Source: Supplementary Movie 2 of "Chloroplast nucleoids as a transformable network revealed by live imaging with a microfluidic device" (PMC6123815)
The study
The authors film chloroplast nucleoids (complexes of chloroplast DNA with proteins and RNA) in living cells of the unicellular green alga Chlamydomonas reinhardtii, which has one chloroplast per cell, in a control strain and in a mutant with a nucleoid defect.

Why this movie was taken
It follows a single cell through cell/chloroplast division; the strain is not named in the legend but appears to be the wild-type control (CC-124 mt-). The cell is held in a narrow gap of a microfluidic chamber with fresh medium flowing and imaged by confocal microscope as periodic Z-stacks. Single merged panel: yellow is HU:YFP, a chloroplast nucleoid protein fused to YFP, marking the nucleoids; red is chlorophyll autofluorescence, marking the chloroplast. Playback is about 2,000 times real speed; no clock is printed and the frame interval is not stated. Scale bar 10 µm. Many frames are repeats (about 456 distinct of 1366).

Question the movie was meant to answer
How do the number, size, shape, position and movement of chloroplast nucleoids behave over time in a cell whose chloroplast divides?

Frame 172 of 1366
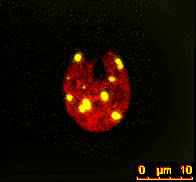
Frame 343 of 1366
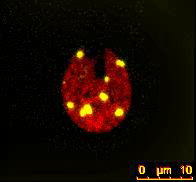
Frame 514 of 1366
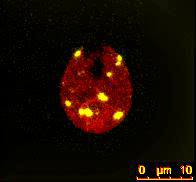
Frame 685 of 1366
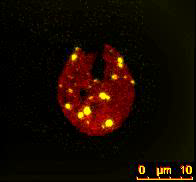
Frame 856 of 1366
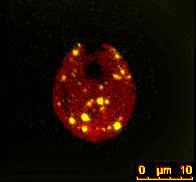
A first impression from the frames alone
Separate nucleoids bud or split within one shared window, long before any furrow. For about 500 frames the main nucleoids only change shape. By frame 625 the lobe-tip doublet has separated, the basal dumbbell has become two bodies, its basal partner carries a smaller bead, and the opposite lobe-tip and lower-flank nucleoids have small satellites. These bodies lie many micrometres apart, so the clustering in time suggests a chloroplast-wide or cell-cycle cue rather than independent fragmentation. Several of the early products are unequal (a large body plus a small bead), which looks more like shedding than equal fission. The small left-flank nucleoid stays single, so the response is not universal and may depend on size.

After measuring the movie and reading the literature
Chloroplast DNA clusters start breaking up before division
In one filmed algal cell, about six hours before division, some chloroplast DNA clusters (five of seven by eye, at most four of seven by any single counting rule) move apart or gain small beads, an onset that the source paper already describes.

A growing Chlamydomonas cell packs its chloroplast DNA into a few bright bodies and disperses them before dividing. The finding says that separate bodies bud or split in one shared window, long before any furrow, under a common cue.

The cue itself cannot be tested here. It needs unsaturated Z-stacks, many cells and a cell-cycle block, and the paper's other movies miss the onset (0 of 4). What remains is one cell.

In that cell the onset is broadly real. Components stay near seven until about frame 570, then reach about eleven by 751-780. Faint spots rise earlier, from 12-13 to 28 between about frames 450 and 540. By eye, five of seven bodies separate or bear beads by 631-664. The count is fragile: nine automatic settings place only zero to four of seven lasting splits inside 508-664.

Two of the five are not new births. The basal pair is best fitted by two bodies almost from the start, and the right-tip doublet is plain at frames 100-180, closes, and reopens. Both move apart in the window, though falling saturation also helps to resolve them. Two bodies stay single, not one: the left flank and the right neck. Yet the left flank loses about a third of its signal meanwhile, so it is not unresponsive.

The timing does not demand a sharp trigger. The best automatic count, four of seven within 51 frames, is unlikely if onsets could fall anywhere before division (p 0.019 for a 60-frame window), but not once the known 7-h dispersal period is assumed (p 0.11). Over the reader's 156-frame span, the visual five of seven gives 0.029 and 0.24. Bodies sharing a rising tendency to fragment would look much the same. Whether the beads are shed or condense nearby is also open.

The source paper states the main point for this very cell. Small particles detach from nucleoids about 6 h before division, and kymograph columns stay unchanged until -6:00 and then branch. Panel matching places frame 586 at about -6:00, in the middle of the reader's window, and Fig. 2a shows the same lobed and beaded bodies. Related work shows networks in dividing Arabidopsis chloroplasts and an S-phase rise in mitochondrial nucleoid number.

What is left is a weak, post hoc size pattern: the two smallest bodies do not visibly split. Dim beads could be missed and the evidence is one saturated projection. The finding is a partly overstated re-description of a published result.

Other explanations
1. Falling saturation reveals pre-existing lobes: about 40% as a contributor for basal-left and right tip, under 10% for everything. For: saturation falls, doublets exist earlier, onset is threshold- and gain-sensitive. Against: left-tip bead survives extra gain in two of three gain settings (580-583), basal separation grows, faint particles multiply.
2. Depth or rotation uncovers hidden bodies: about 15% for any one bead, under 5% for all. For: 2D rendering only; right tip closes and reopens. Against: several distant sites and a global particle rise in one period. Z-stacks not available.
3. Passive stretching by growth: under 5%; growth about 2.5% against a basal separation rise of 5.7 to 8.5 px.
4. Independent fragmentation with a shared rising tendency, no sharp trigger: about 60% as the form of the timing; the epoch-restricted null is not rejected for the counts found.
5. Beads condense from already dispersed particles next to the bodies: about 25%; faint particles do rise before resolved beads.

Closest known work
Nearest: PMC6123815 (opened; source paper). Same cell, time, and detachment/division of nucleoids before division. Left over: only per-nucleoid bookkeeping (two splits are old doublets; the two smallest bodies stay single).
PMC2923531 (opened): filamentous nucleoid network in dividing Arabidopsis chloroplasts, altered by YlmG; no live onset timing.
PMC5595809 (opened): HeLa mitochondrial nucleoids attach/detach throughout the cycle and rise in number mainly in S phase; other organelle and organism.
PMC4154389 (opened): plastid nucleoid review; cites redox control of chloroplast DNA replication in Chlamydomonas.
PMC3613479: could not be opened; known only by title and that review's mention.

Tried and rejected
Identical kept frames: none. Growth stretching: too small. Saturation as sole cause: rejected for the global particle rise and most left-tip settings, not for the basal pair or basal-right. Late right-neck split (757): probably a neighbour entering its region. moc movies as negative control: they miss the window. Movie 1 as replicate: already particulate. Two-Gaussian fits have rms residuals of 17-31 grey levels and missed beads visible by eye at the left tip and lower flank, so they support separation trends only. A 5-of-7 synchrony claim: withdrawn as an automatic result, since the settings gave 0 to 4 of 7.

